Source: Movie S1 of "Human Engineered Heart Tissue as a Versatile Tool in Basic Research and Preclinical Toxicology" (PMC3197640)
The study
The authors differentiate human embryonic stem cells (hES2 line) towards heart muscle cells as floating embryoid bodies (EBs), using a three-stage growth factor protocol. The EBs are later dissociated and the cells cast in fibrin between elastic silicone posts to make small strips of tissue for drug testing.

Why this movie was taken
It documents the EBs themselves, before dissociation and casting. The text cites it for EBs after transfer to serum-containing medium and 20% oxygen (day 12–15) and for their assessment around day 15–20; the exact day of this recording is not stated. Single panel, transmitted light, 10× magnification. No drug treatment is mentioned for this movie and no fluorescent marker is indicated; the yellow-brown colour is not a reporter. The rounded bodies are EBs; the dark patches within them are not identified in the paper. Frame interval, duration and scale bar are not given (361 frames).

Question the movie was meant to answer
Do the EBs show any spontaneous contractile activity at this stage, and if so, in which EBs, in what part of each, and with what timing?

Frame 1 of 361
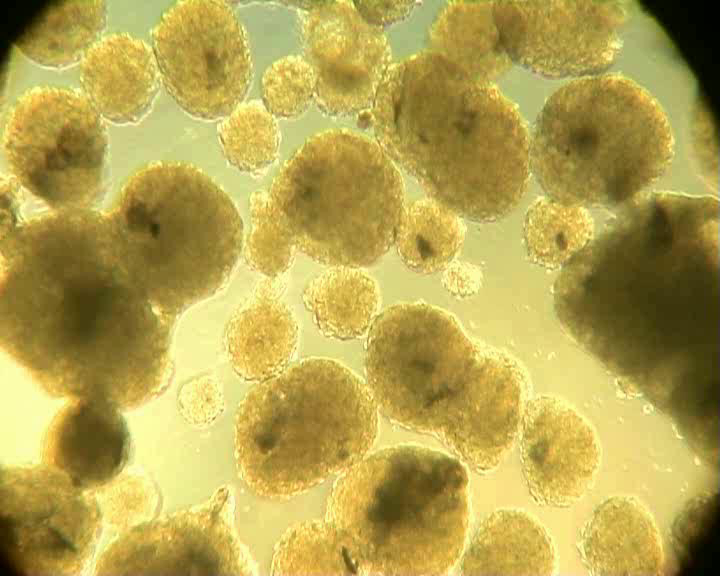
These embryoid bodies are free-floating aggregates of human embryonic stem cell progeny that growth factors have steered through mesoderm towards heart muscle. Each is a mixed tissue, usually containing cardiomyocytes alongside non-muscle cells. In cardiomyocytes at this stage, spontaneous depolarisation, driven by membrane pacemaker currents and calcium release from internal stores, normally raises cytosolic calcium and makes the sarcomeres shorten. Gap junctions pass the excitation on, so a coupled patch beats as one and drags passive neighbours with it. The movie asks which bodies have built such a patch, where it lies, and whether separate bodies keep separate rhythms.

The bodies here are compact and cohesive, with mostly smooth, intact margins and few loose cells between them, as expected of a healthy suspension culture. They differ greatly in size, and several are joined, including a two-lobed pair near the centre and a large cluster with a small dense sphere attached at one side, probably through fusion. Such junctions could let excitation, or merely mechanical pull, cross between bodies. The dark patches may be dense or dying cores, pigment or simply thicker tissue; they cannot be taken as muscle. A single frame cannot reveal beating, so contractile state remains open.

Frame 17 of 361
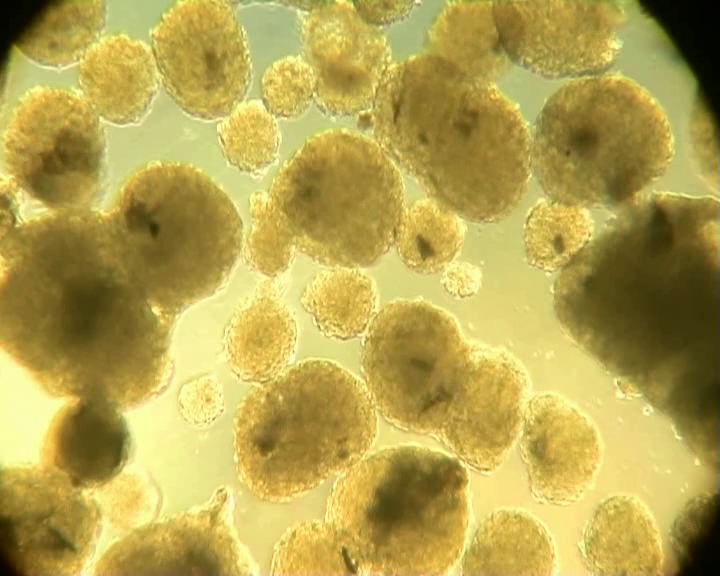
Several embryoid bodies already contract here, most plausibly because cardiomyocyte patches inside them shorten. The large body with several small dark spots goes first: its tissue draws inward from about frame 4, peaks near 8 and has nearly recoiled by the end, one complete twitch. Rise and recoil within a dozen or so frames argue against slow remodelling.

The two-lobed pair near the centre follows from frame 8. Its waist narrows, the notch between its lobes deepens and the lobes are pushed apart, so the whole pair lengthens by about 3%. Muscle pulling across the waist would squeeze an almost incompressible tissue in this way. The pair holds that form until about frame 17.

The small oval body touching its outer lobe is nudged as the pair lengthens, then begins a separate, larger deformation at about frame 15, so force within the oval body itself is likely. A small round body touching the other lobe moves exactly with the pair, which could be drag or coupling. Another small round body nearby tapers at one end. The body abutting the fused cluster's upper end also starts to draw in at frame 15. The cluster, the big central body and the dense mass stay still.

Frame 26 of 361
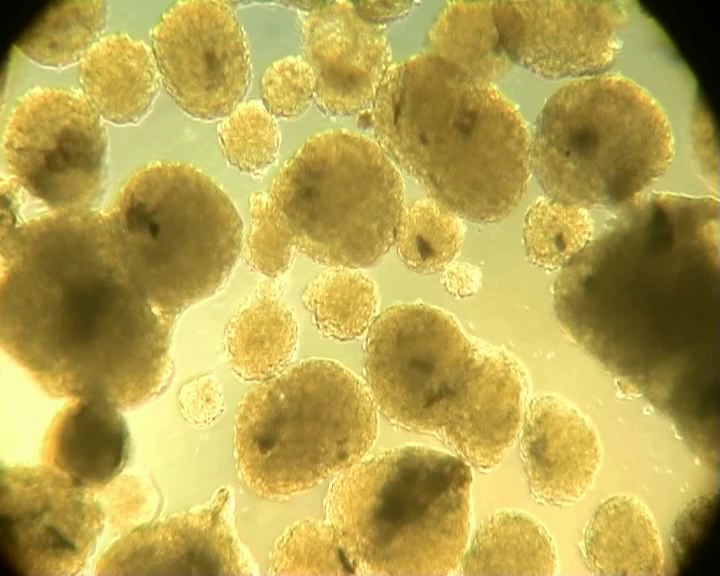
The two-lobed embryoid body relaxes. Over roughly six frames from about frame 18 its waist reopens, the notch becomes shallower and the lobes draw back together, completing one twitch. Relaxation on this timescale fits cardiomyocytes: as calcium is presumably pumped back into stores, the sarcomeres let go and stretched matrix and passive cells recoil. One cycle does not establish a rhythm.

The oval body against its outer lobe does the opposite at first. It goes on contracting while the pair relaxes, peaks near frame 21 and is still only partly recovered at 26. Two touching bodies in opposite phases suggest separate muscle rather than one pulling the other.

The body with the large dark patch starts its own contraction at about frame 19: its corner facing the pair sharpens and the patch is drawn toward that corner, reaching nearly full extent by 26. The onset falls as the pair begins to relax, so recoil of the pair might contribute, but the movement is larger than a small passive nudge would explain. The body abutting the fused cluster peaks near frame 19 and recoils. The cluster and big central body remain still.

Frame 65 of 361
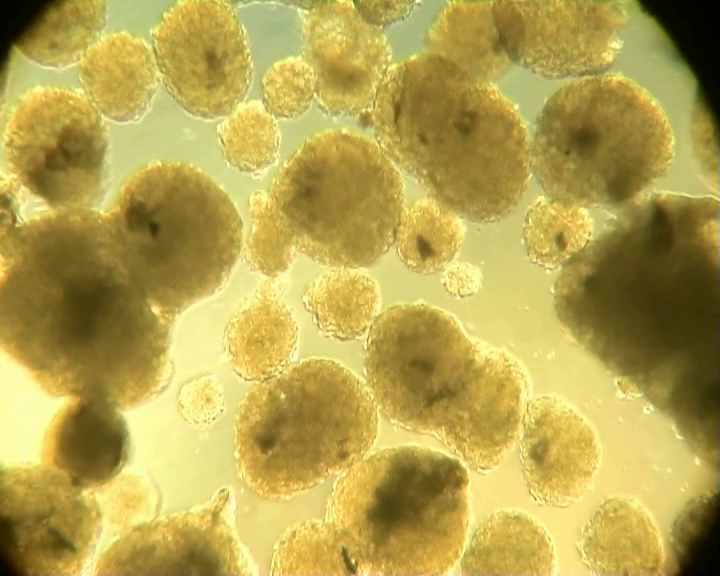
The embryoid body with the large dark patch relaxes early in this interval, completing one twitch. It holds its sharpened corner until about frame 28, then over about six frames the upper margin rounds, the corner blunts and the patch returns. The sharpened form lasted only a dozen or so frames and the blunt form is the long resting state, so the sharpened form is probably the contracted one. The two-lobed pair is at rest throughout, so the force arises within the dark-patch body.

Large bodies that had seemed inactive now contract too. The large body beside the pair, on the side away from the oval one, and the big central body both begin near frame 30, peak near 35 and recover by about 43. The large body against the dense mass contracts at about 49 to 61. Near the field edge, two bodies bridged by a strip of tissue twitch together from about frame 35, which could reflect excitation or pull carried along the bridge.

The bodies therefore take turns. Muscle patches are widespread, and each probably follows its own pacemaking cells. The fused cluster and the dense mass still show no contraction.

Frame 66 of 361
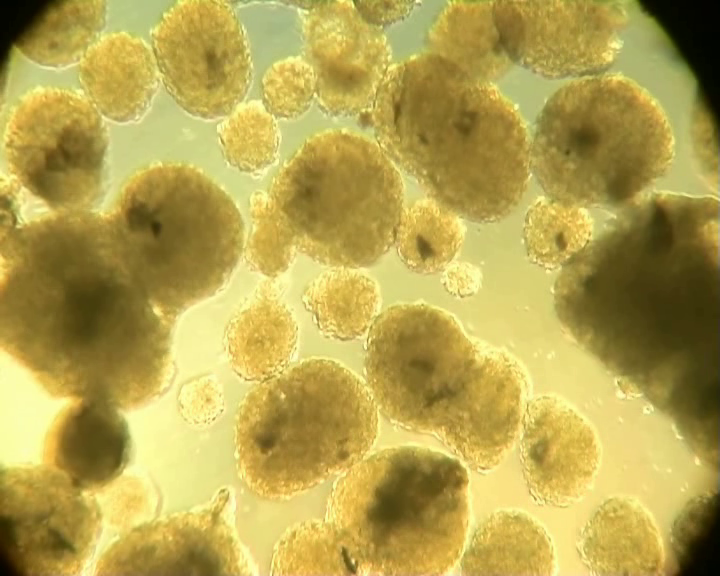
The large fused cluster with the attached dense sphere now jerks, joining the bodies that have already contracted. Within a single frame step, its rounded upper lobe, main mass and sphere all shift slightly toward the centre of the field. The small loose body and the oval bodies beside it stay in place, which argues against fluid flow or stage movement.

The probable cause is the start of a twitch: a coupled cardiomyocyte patch shortens somewhere in the cluster and its cohesive matrix carries the passive tissue along. The lobes move almost as one unit, with little clear narrowing at the notch between them, so the muscle cannot be located. It may even lie outside the field, and a push from an unseen neighbour is also possible. The sphere's movement shows mechanical attachment, not that it is contractile. Recoil and repetition would be needed to call this a beat.

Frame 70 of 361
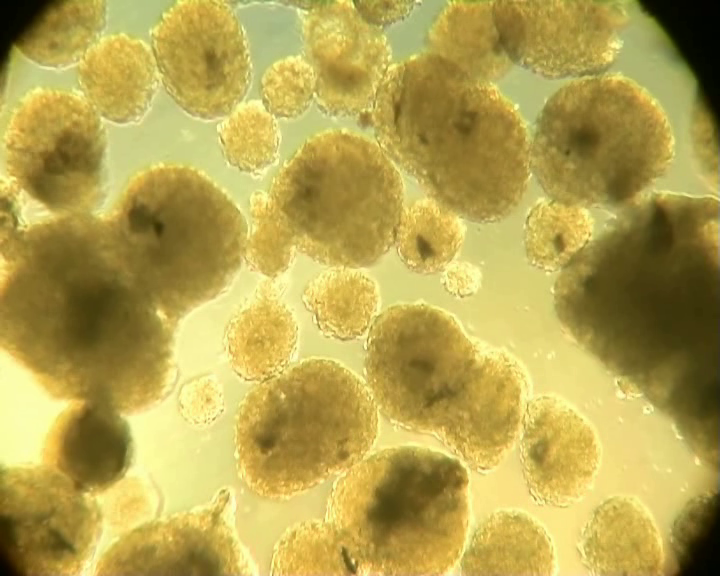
The large fused cluster is still being carried toward the centre of the field, so the jerk in the last note was the onset of a twitch. Its upper lobe, main mass and attached dense sphere move fastest in the first two frames and then slow, nearing their full displacement by frame 70. The small loose body beside the sphere holds its place, which still argues against flow. A steep rise that flattens fits cardiomyocytes activated almost together and shortening against a bulky, compliant mass of passive tissue.

The body abutting the cluster's upper end also begins to move: its tissue and dark patch are drawn toward the cluster from about frame 68. It made the same movement near frame 15, when the cluster was still, so this is most likely its own second beat, happening beside the cluster's by chance. Some strain passed across the contact may add to it.

The two-lobed pair and the dark-patch body are at rest, so the cluster's activity is not synchronised with theirs.

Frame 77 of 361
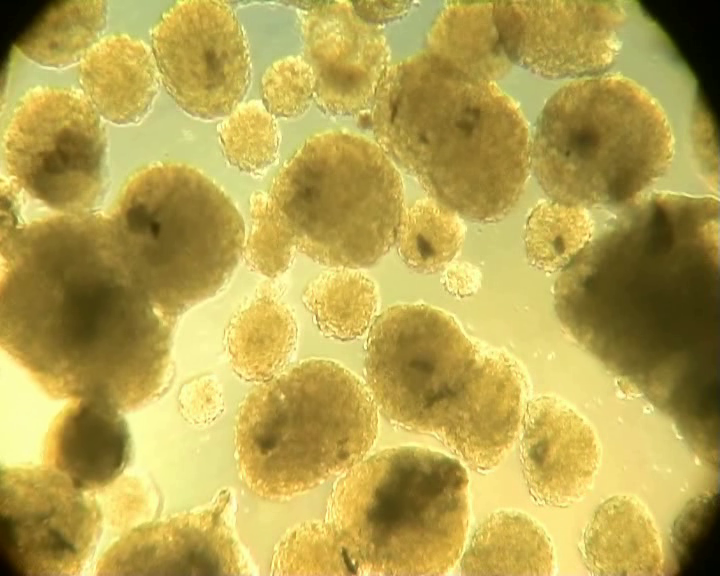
The large fused cluster now relaxes, supplying the recoil that was missing from its contraction. It stays near its peak until about frame 72. Its upper lobe, the notch beside it and the attached dense sphere then slide back away from the centre of the field over about five frames, and roughly a third of the displacement is still left at 77. The small loose body beside the sphere does not follow, so flow or stage movement remains unlikely.

A quick pull, a brief peak and a slower return fit a cardiomyocyte twitch: as calcium is presumably cleared from the cytosol, the sarcomeres release and the stretched passive tissue springs back, with a viscous tail in so large a mass. This strengthens the case for one beat, though not yet for a rhythm. The lobes return almost as a unit, so the force source stays unlocated and may lie outside the field.

The abutting body also passes its peak and starts to relax. The body with several small dark spots begins a second contraction near frame 75, about 70 frames after its first, the first repeat in a body that is clearly apart from the cluster. The two-lobed pair and dark-patch body stay at rest.

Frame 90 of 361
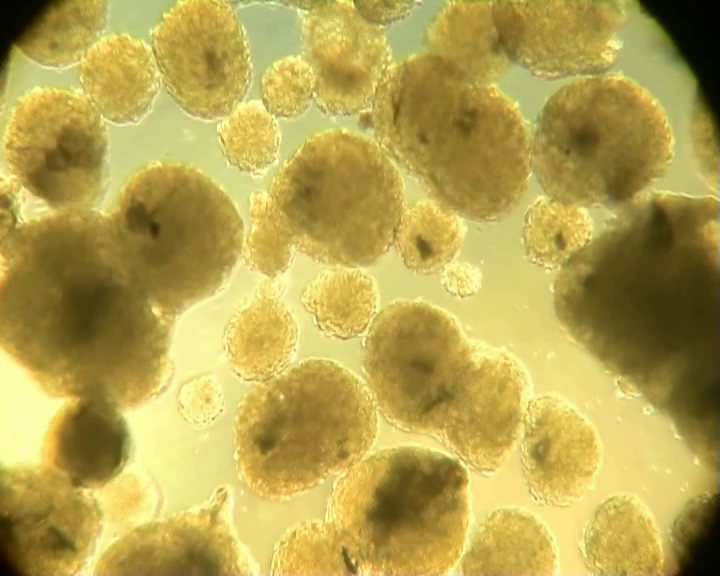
The embryoid body with several small dark spots completes a second contraction. It peaks near frame 82, when its upper part darkens and separates more distinctly from the rest, and by 90 it has mostly recoiled. The form repeats its first twitch some 70 frames earlier, so the same cardiomyocyte patch has probably fired again under its own pacemaking cells.

The two-lobed pair starts its own second contraction only in the last three frames. From frame 88 its waist narrows, the notch deepens and its ends are pushed apart, just as in its first twitch, with an onset about 80 frames after the first. The oval body touching its outer lobe shifts slightly at the same moment, which passive strain from the lengthening pair explains.

The small tapering body near the pair also tightens between about frames 75 and 89. The fused cluster keeps settling slowly toward its resting position. The pair contracts while the spotted body relaxes and the cluster rests, so at least three different timings run side by side.

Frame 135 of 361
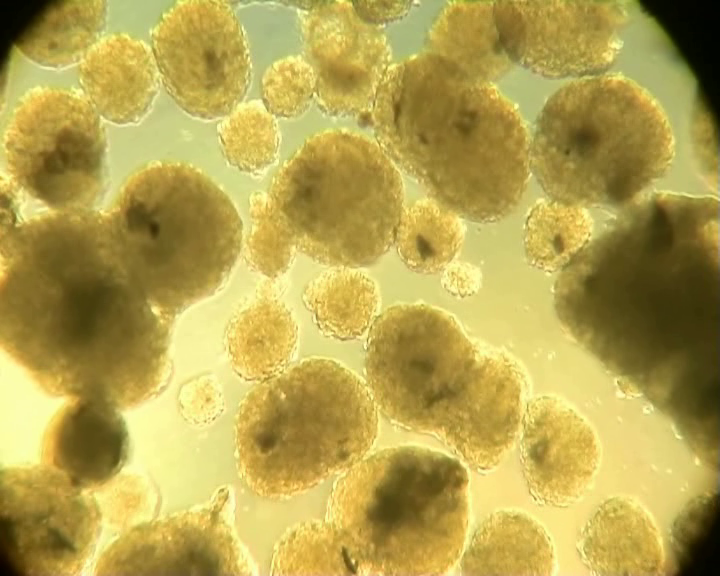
The two-lobed embryoid body finishes its second beat and then rests. It is fully contracted at about frame 93, with the waist about 4% narrower and the pair about 3% longer than at rest. By about 102 the waist has reopened and the ends have drawn back, and it stays at rest through 135. Shortening across the waist with lengthening along the axis suggests a cardiomyocyte patch or band running across the junction, near the dark streak.

Most neighbours also repeat, one after another. The dark-patch body contracts from about frame 93 to 108, and a smaller body against its far flank moves exactly with it. The oval body makes its own twitch from 96 to 110, again after the pair but with a longer delay than the first time. The large body beside the pair, the big central body and the body against the dense mass then contract between about 115 and 135. The body abutting the fused cluster beats from about 127 while the cluster itself is at rest, which shows that it needs no pull from the cluster.

Even the small loose body twitches between about 91 and 110, its margin flattening on one side. The shifting delays between touching bodies argue for separate pacemakers.

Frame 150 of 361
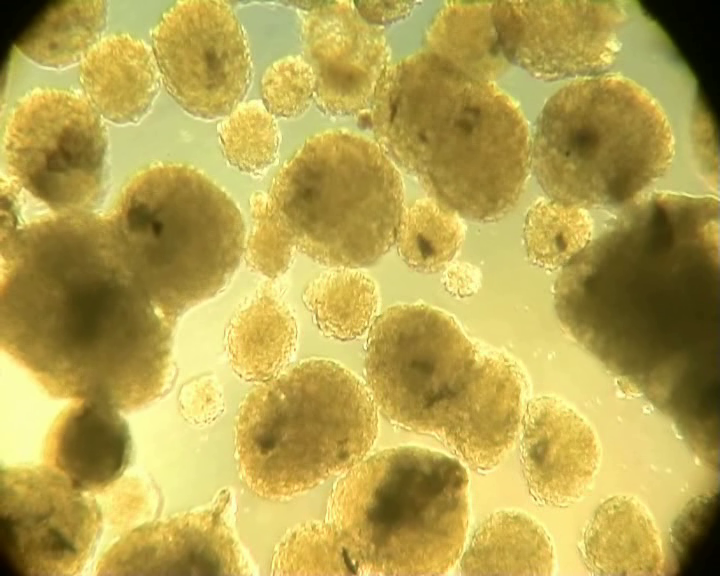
The large fused cluster now contracts again, the repeat that was missing and good evidence that it beats spontaneously. It stays in place until about frame 148. By frame 150 its upper lobe, main mass and attached dense sphere have all moved toward the centre of the field, as in the first twitch, while the small loose body beside them stays put. The two onsets are about 83 frames apart. The force source remains unlocated.

The body with several small dark spots begins its third contraction at about frame 146 and is near its peak by 150. Its onsets have come about every 71 frames. It started some eight frames after the cluster the first time and starts about three frames before it now, so the near-coincidence reflects two different periods drifting past each other rather than coupling.

The small round body near the pair again tapers to a point at one end from about frame 142, roughly 66 frames after its last tightening, so it too is probably beating. The body abutting the cluster finishes relaxing early in the interval. The two-lobed pair stays at rest.

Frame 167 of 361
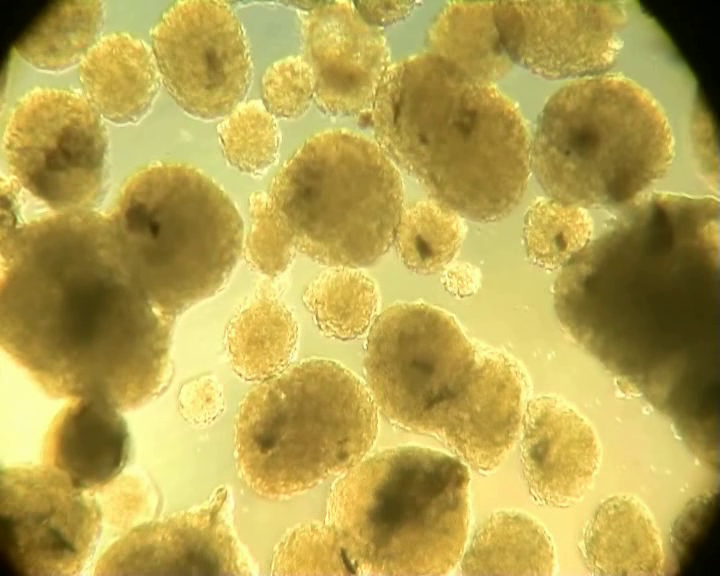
The large fused cluster peaks and relaxes again, completing a second contraction-relaxation cycle. Its upper lobe and attached dense sphere reach full displacement near frame 154 to 155, then return away from the centre of the field, steeply until about 162 and slowly afterwards, while the small loose body stays put. The course repeats the first cycle closely: about six frames of rise, a short peak and a longer, slowing recoil. Calcium is presumably being cleared, letting stretched passive tissue spring back. The same coupled patch probably fired twice, though it remains unlocated.

The body abutting the cluster shifts slightly as the cluster peaks, broadly in the same direction and less than in its own beats. That looks like passive drag across their contact.

The body with several small dark spots holds its contraction to about frame 155 and has relaxed by about 160, completing its third cycle. The two-lobed pair and the dark-patch body are at rest until the last frame or two, when both start to contract. They had been about 11 and then 5 frames apart, so this simultaneity looks like drifting phases rather than coupling.

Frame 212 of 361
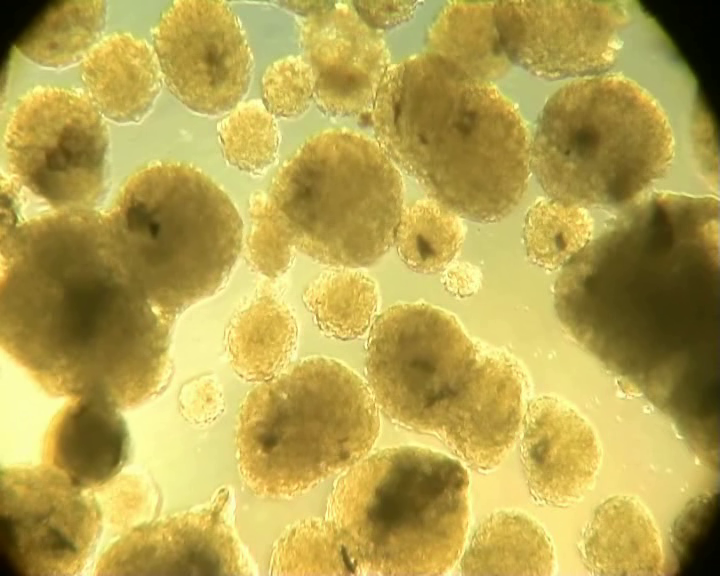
Almost every body in view contracts once during this interval, each at its own time. The two-lobed pair beats from about frame 167 to 180, with the same narrowed waist and pushed-apart ends as before, about 79 frames after its last beat. The dark-patch body beats alongside it, from 166 to 181. The oval body touching the pair is nudged by the pair and then makes its own twitch from about 179 to 192, later after the pair than in earlier cycles, as expected if its pacemaker is slower.

The body abutting the fused cluster follows at 183 to 194 with the cluster at rest, the body against the dense mass at 191 to 204, and the big central body from 199, nearly relaxed by 212.

The large body beside the pair, on the side away from the oval one, starts its third contraction at about frame 207. By 212 its upper margin and the shoulder facing the pair bulge and its lower flank flattens, while the pair and dark-patch body stay in place, so the force is its own. The fused cluster stays at rest throughout, consistent with its slow rhythm.

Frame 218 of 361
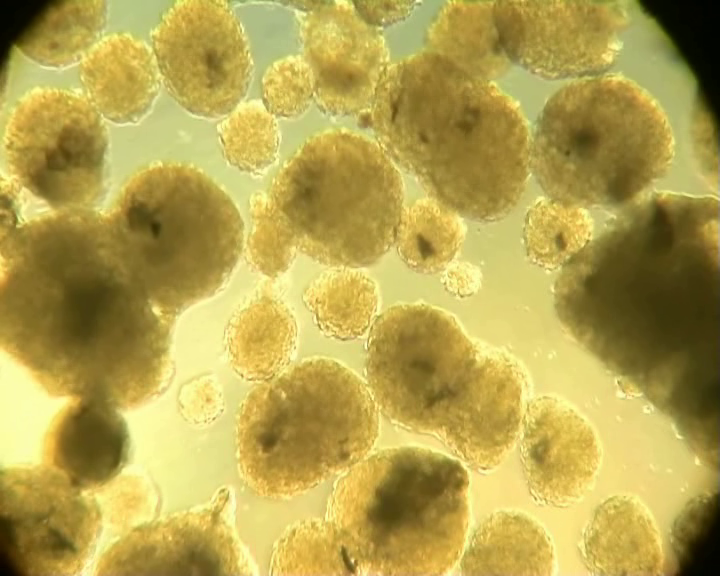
The large fused cluster appears to begin a third contraction, which would strengthen the case for slow spontaneous beating. It stays still until the final frame step. By frame 218 its upper lobe and the notch below it have shifted slightly toward the centre of the field, while the small loose body nearby stays put. The three onsets are about 83 and 69 frames apart, so the probable pacemaking patch is slow and somewhat irregular. The shift is small, and only a peak and recoil would confirm it.

The body with several small dark spots starts its fourth contraction about a frame earlier: its upper part looks less streaked and its spots sharpen. Its onsets keep to about 71 frames, whereas the cluster's do not, so the near-coincidence does not indicate one shared pacemaker.

The large body beside the two-lobed pair peaks near frame 215 and has begun to recoil by 218, which supports a twitch driven by its own muscle. The big central body has just finished relaxing. The pair and the dark-patch body are at rest.

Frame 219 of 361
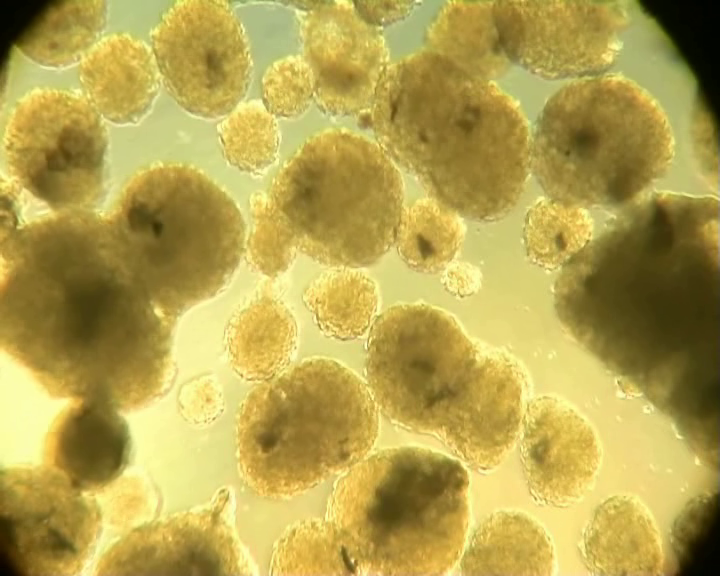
The large fused cluster is now clearly contracting, which supports the tentative third onset in the last note. Over this single frame step its upper lobe, with the dark spot inside, its main mass and the attached dense sphere all move further toward the centre of the field, while the small loose body beside them stays in place. The pull has therefore spread through the whole aggregate, as in the first two twitches, and flow or stage movement remains unlikely.

The fast early rise probably reflects excitation sweeping through gap-junction-coupled cardiomyocytes, whose shortening drags the cohesive passive tissue along. Three similar onsets make repeated spontaneous beating the best explanation, although recoil has yet to complete this cycle. The lobes still travel almost together, so the muscle patch stays unlocated and may lie outside the field.

The two-lobed pair and the large body beside it show no matching change, so the cluster's beat still looks independent of theirs.

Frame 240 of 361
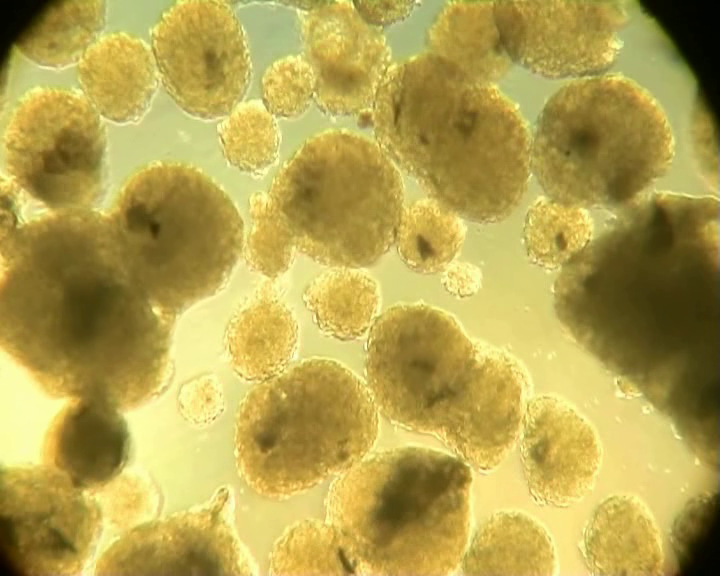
The large fused cluster peaks and relaxes, completing a third contraction-relaxation cycle and making repeated spontaneous beating the strong interpretation. Its upper lobe and attached dense sphere reach full displacement near frame 224, then move back, mostly by about 232, and creep to rest afterwards, while the small loose body stays put. The time course matches the earlier cycles, so the same cardiomyocyte patch has probably fired again; that patch is still unlocated.

The large body beside the two-lobed pair has recoiled to its smooth oval outline by about frame 226. This completes its third twitch, with onsets nearly 90 frames apart, the longest interval so far among the repeatedly beating bodies. The body with several small dark spots peaks near 221 and is relaxed by about 229.

The dark-patch body begins its fourth contraction at about frame 238, its corner sharpening and its patch drawn toward it, about 72 frames after its last. Its large neighbour is at rest by then, so pull from that side is unlikely. The body abutting the fused cluster starts again at the very end. The pair is at rest.

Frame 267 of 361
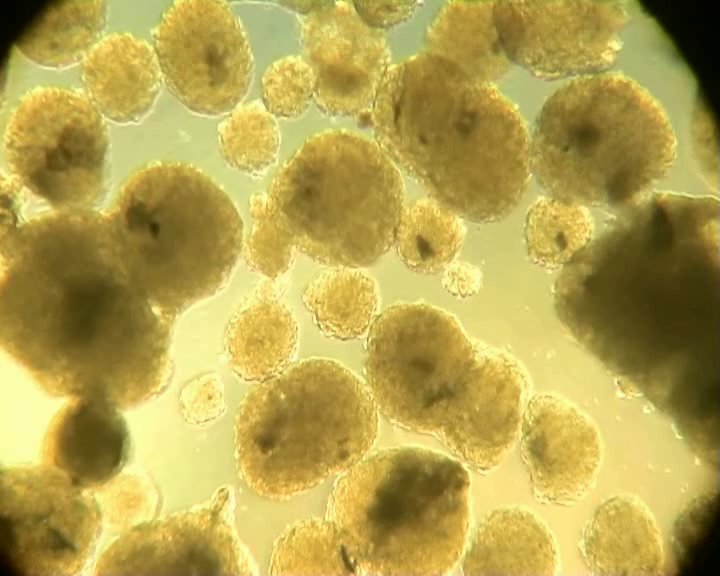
The two-lobed embryoid body beats a fourth time. From about frame 245 its waist narrows and its ends are pushed apart, it peaks near 250, and it has relaxed by 257. Its four onsets, near 8, 88, 167 and 245, are 78 to 80 frames apart, a steady rhythm that suggests one dominant pacemaking group.

The dark-patch body completes its fourth cycle: its corner stays sharp to about frame 247, then blunts by about 253 as the upper margin rounds. It began before the pair this time, having begun after it in the first two cycles. The order has reversed, which two coupled tissues would not be expected to do.

The oval body is nudged slightly while the pair is lengthened, then contracts strongly on its own from about frame 262, its flank indenting while the pair is at rest. The force is therefore within the oval body.

The body abutting the fused cluster also beats, from about 240 to 251, and the small body beside it is carried along, while the cluster rests. The body against the dense mass contracts from about 261, and the small loose body makes its second twitch from about the same time, some 170 frames after its first.

